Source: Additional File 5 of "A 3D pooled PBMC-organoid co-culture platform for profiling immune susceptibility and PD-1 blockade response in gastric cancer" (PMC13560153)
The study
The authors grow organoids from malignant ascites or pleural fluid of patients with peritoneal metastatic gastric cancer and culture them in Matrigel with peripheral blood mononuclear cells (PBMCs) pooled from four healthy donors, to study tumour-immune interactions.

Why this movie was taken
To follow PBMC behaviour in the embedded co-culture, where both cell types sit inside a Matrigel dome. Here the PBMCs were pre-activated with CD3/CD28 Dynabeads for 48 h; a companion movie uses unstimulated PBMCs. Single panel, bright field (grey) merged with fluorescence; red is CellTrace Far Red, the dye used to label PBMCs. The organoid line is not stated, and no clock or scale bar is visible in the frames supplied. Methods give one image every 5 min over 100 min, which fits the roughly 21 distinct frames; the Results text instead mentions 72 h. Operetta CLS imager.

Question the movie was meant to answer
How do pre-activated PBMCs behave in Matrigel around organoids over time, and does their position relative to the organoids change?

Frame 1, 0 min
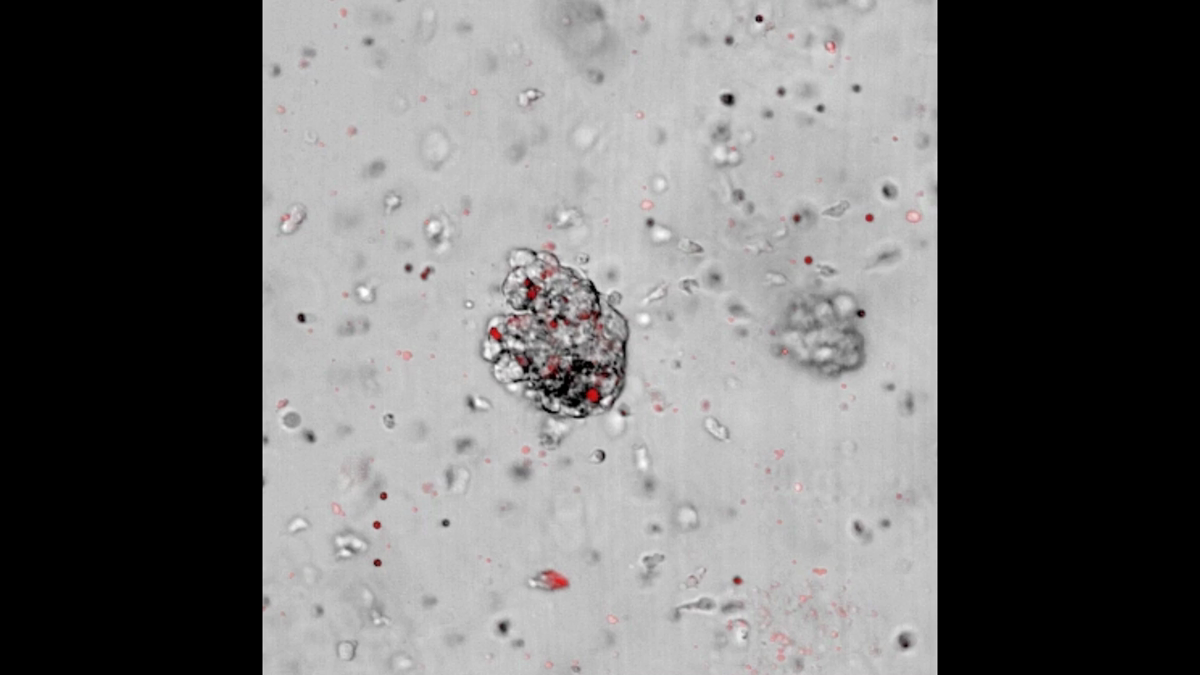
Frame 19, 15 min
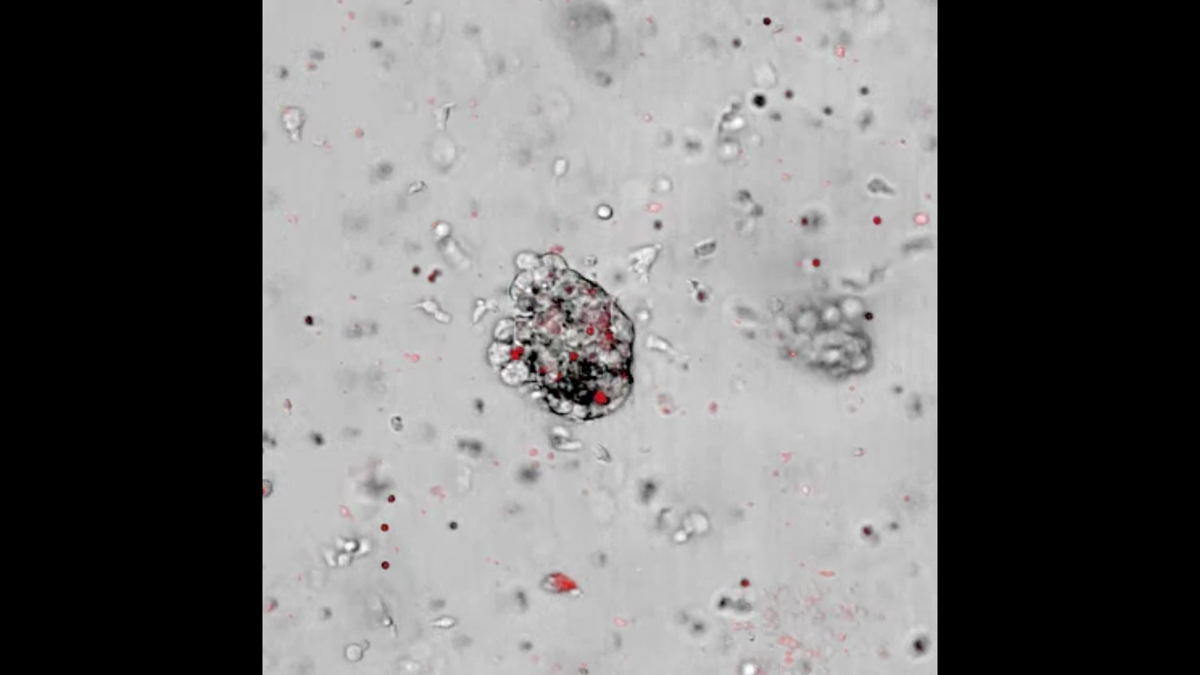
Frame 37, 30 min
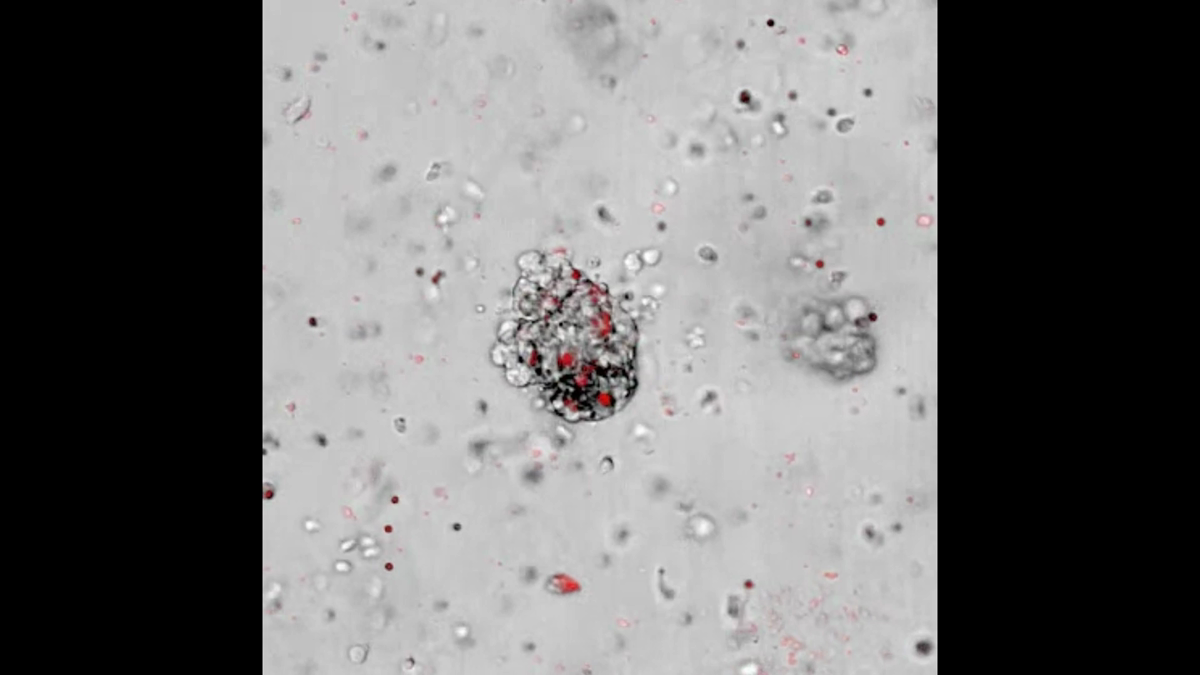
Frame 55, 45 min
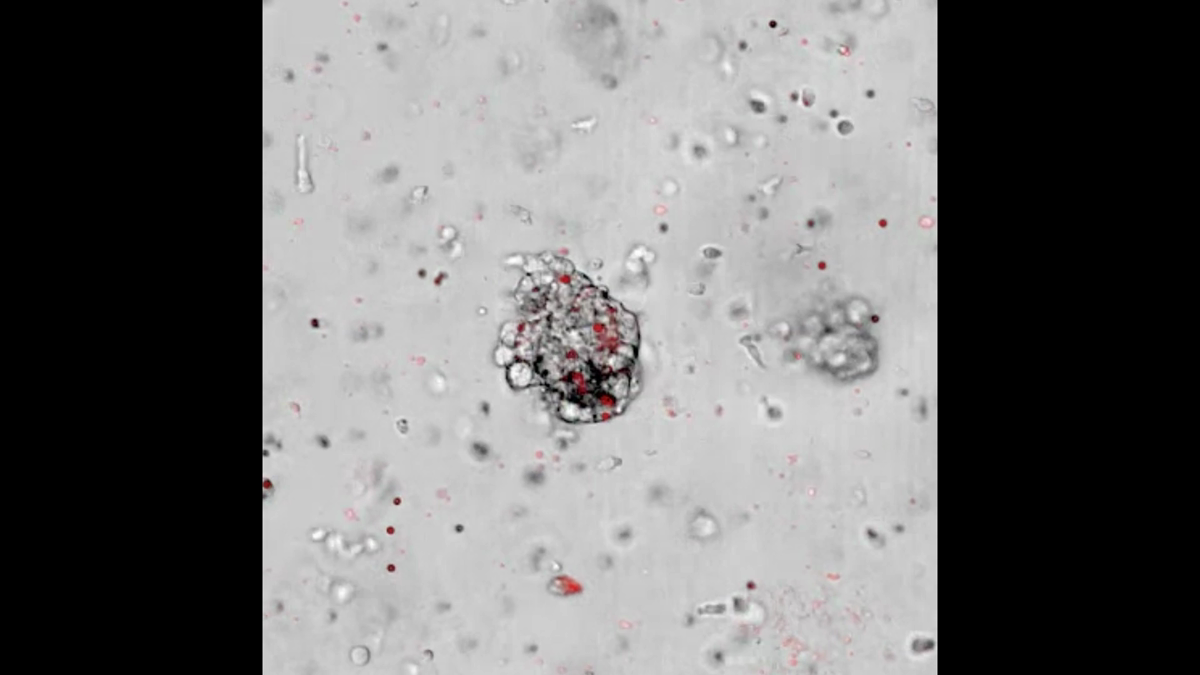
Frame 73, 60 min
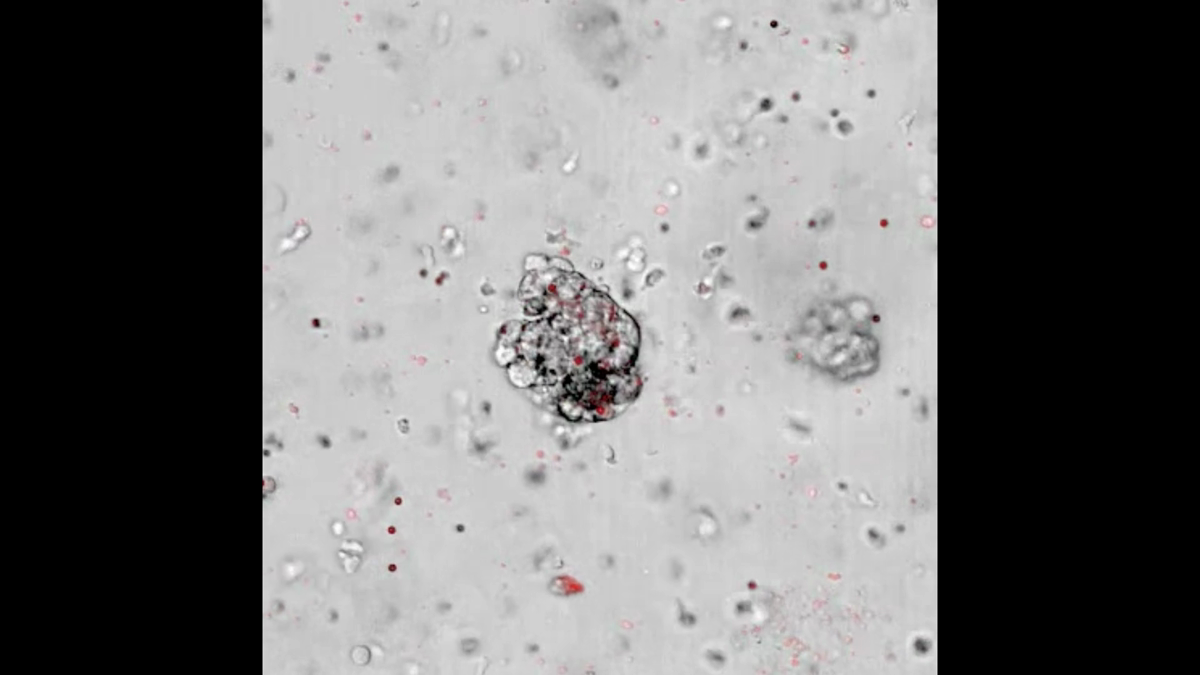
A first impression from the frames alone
Visible CellTrace is mobile over the organoid but mostly stationary in the gel, where the roaming cells are pale. Seen: in the gel, nearly every clear CellTrace object (the bright cell below, labelled dark spheres, small spots) keeps its place, while the cells that crawl show little or no label. Over the organoid the CellTrace spots rearrange in almost every new image. If the dye marked one PBMC population at random, labelled crawlers should be common in the gel too. Inference: the tumour may retain or select a strongly labelled, motile subset. Alternatively, tumour cells or phagocytes may carry dye taken from dead PBMCs, so that the moving spots are vesicles or debris. A third option is that faint crawlers fall below the display threshold and become visible only where signal overlaps or out-of-focus light adds. This matters because organoid CellTrace is the natural readout for infiltration.

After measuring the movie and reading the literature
Dye shifts within tumour, stays put in gel
In one movie, red dye meant to mark immune cells moves constantly over a tumour organoid, while in the gel most red objects stay still and only 28 of 548 sightings of moving objects show red; because the movie hides weak red and shows red more easily on dark areas, it cannot prove that the tumour holds a special set of dyed cells.

What cannot be settled comes first: this is one merged movie of one in-focus organoid, without separate fluorescence, identity markers or an organoid-only control. The cause of the contrast is therefore untested.

The contrast itself is real. Activated blood cells crawl through gel around a gastric cancer organoid; red dye was meant to mark them. After removing repeated images and drift, strong red over the organoid overlaps between successive images by only 0.19, against 0.84 in gel. In gel, 77% of strong red sits where red is nearly always present; over the organoid, none does. Only 28 of 548 moving gel object-frames show red, although 70 static red objects are detected in the same gel. Non-static red peaks number 18-28 per image over the organoid and 1-5 just outside. There are exceptions: at least one gel crawler is clearly labelled, and one organoid spot stays for about nine images.

In the companion movie of unstimulated cells, little moves and red over the organoid is static. Churning is thus not automatic over a dark organoid, though one movie per condition is thin. The supplement swaps the two captions.

I think an ordinary mixture is most likely: dim activated crawlers, static dead cells, debris or beads, and infiltrated cells made visible over a dark, slightly red organoid. The overlay shows less red on bright ground and appears to clip weak red: it is near zero in 90% of gel pixels but 25% of organoid-core pixels. Dark gel movers are red in 20% of cases, mid-grey ones in 5% and brighter ones in none.

Some measurements speak against display as the whole answer. Near-equal redness at matched darkness rests on few gel objects, in the darkest bin on one site. At mid-grey the organoid excess is 4- to 12-fold, still 2- to 6-fold after excluding pixels near dark red. The second, blurred organoid shows no increase. A bright, motile, tumour-resident subset therefore remains possible, but no labelled cell was followed in.

Dye transfer is also open. In one case a static speck vanishes as a crawler arrives, and a similar speck then rides on the cell's edge; this may be overlap. Tumour cells can take up lymphocyte material.

The paper reports infiltration and treats red as PBMC position; its figures could be judged only by caption. Dyed T cells moving within tumour models are known. What is left is a caution: total red here mixes static label with moving cells and misses most crawlers.

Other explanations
1. Tumour retains or selects a brightly labelled motile PBMC subset (about 15%). For: edge step (18-28 peaks inside against 1-5 just outside) and residual 2- to 6-fold excess. Against: some dark gel movers are as red; hidden threshold not excluded; no labelled cell was followed entering and staying; no markers.
2. Dye carried in tumour cells, phagocytes or as specks on crawlers (about 20%). For: organoid red regions are small (median 7.8 px, near the dark spheres' 7.5 px); one apparent speck pick-up; tumour cells can acquire T-cell material. Against: rearrangement every 5 min is fast for vesicles inside tumour cells; one pick-up may be chance overlap.
3. Pure rendering or focus artefact without real dye motion (about 8%). For: lost red pixels brighten on average (G 78 to 102), and the organoid bright field itself changes (correlation 0.80 against 0.99 in the other movie). Against: 48% of lost bright-red pixels stay dark, so dark-gating alone does not switch them off.
4. Strong labelling slows cells (about 5%). Dyes affect T-cell speed, but this does not make organoid spots mobile.

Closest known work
Nearest: PMC11718817 (opened, passages): CellTracker Deep Red CTLs tracked inside pancreatic spheroids with macrophages by light sheet. Same: far-red-dyed T cells moving within tumour. Differs: purified CTLs, 3D tracking. Left as new: mobile label over the organoid beside mostly static label and pale crawlers in the same gel.
PMC9849137 BEHAV3D (opened, passages): dyed T cells with organoids range from static to mobile and organoid-engaging; debris excluded by channel arithmetic.
PMC4431811 (opened, passages): dye choice alters T-cell speed in mouse lymph node; no organoid.
PMC11967428 (opened, opening passages): tumour cells acquire T-cell proteins and DNA; supports rival 2, not this dye.
PMC11850476 (opened, passages): organoid-PBMC bright-field imaging; no dye issue in passages read.
PMC8034728 (opened, passages): CellTrace on tumour cells, not immune cells.
PMC6446909 (not opened, abstract): division dyes halve per division.

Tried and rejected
Drift or repeated frames as cause of turnover: rejected.
Red switched only by bright-field flicker: not sufficient; 48% of lost bright-red pixels stay dark.
Crawlers simply too bright to show red: not sufficient; most moving objects are mid-grey (G 140-170), and 5% of these are red, while static pale-pink spots are visible on similar grey.
Parity at matched darkness as proof that the display explains everything: withdrawn; few gel objects, and mid-grey excess persists.
Local blur or chroma mixing as the whole mid-grey excess: rejected in part; 2- to 6-fold remains at 8 px exclusion.
Pedestal effect at the second organoid: not found, though its red background is low.
The bright red cell below the organoid as a test of how colours blend: undecidable, its red half is also dark. F assumes screen-like mixing.
One script failed on an empty selection and was rerun.

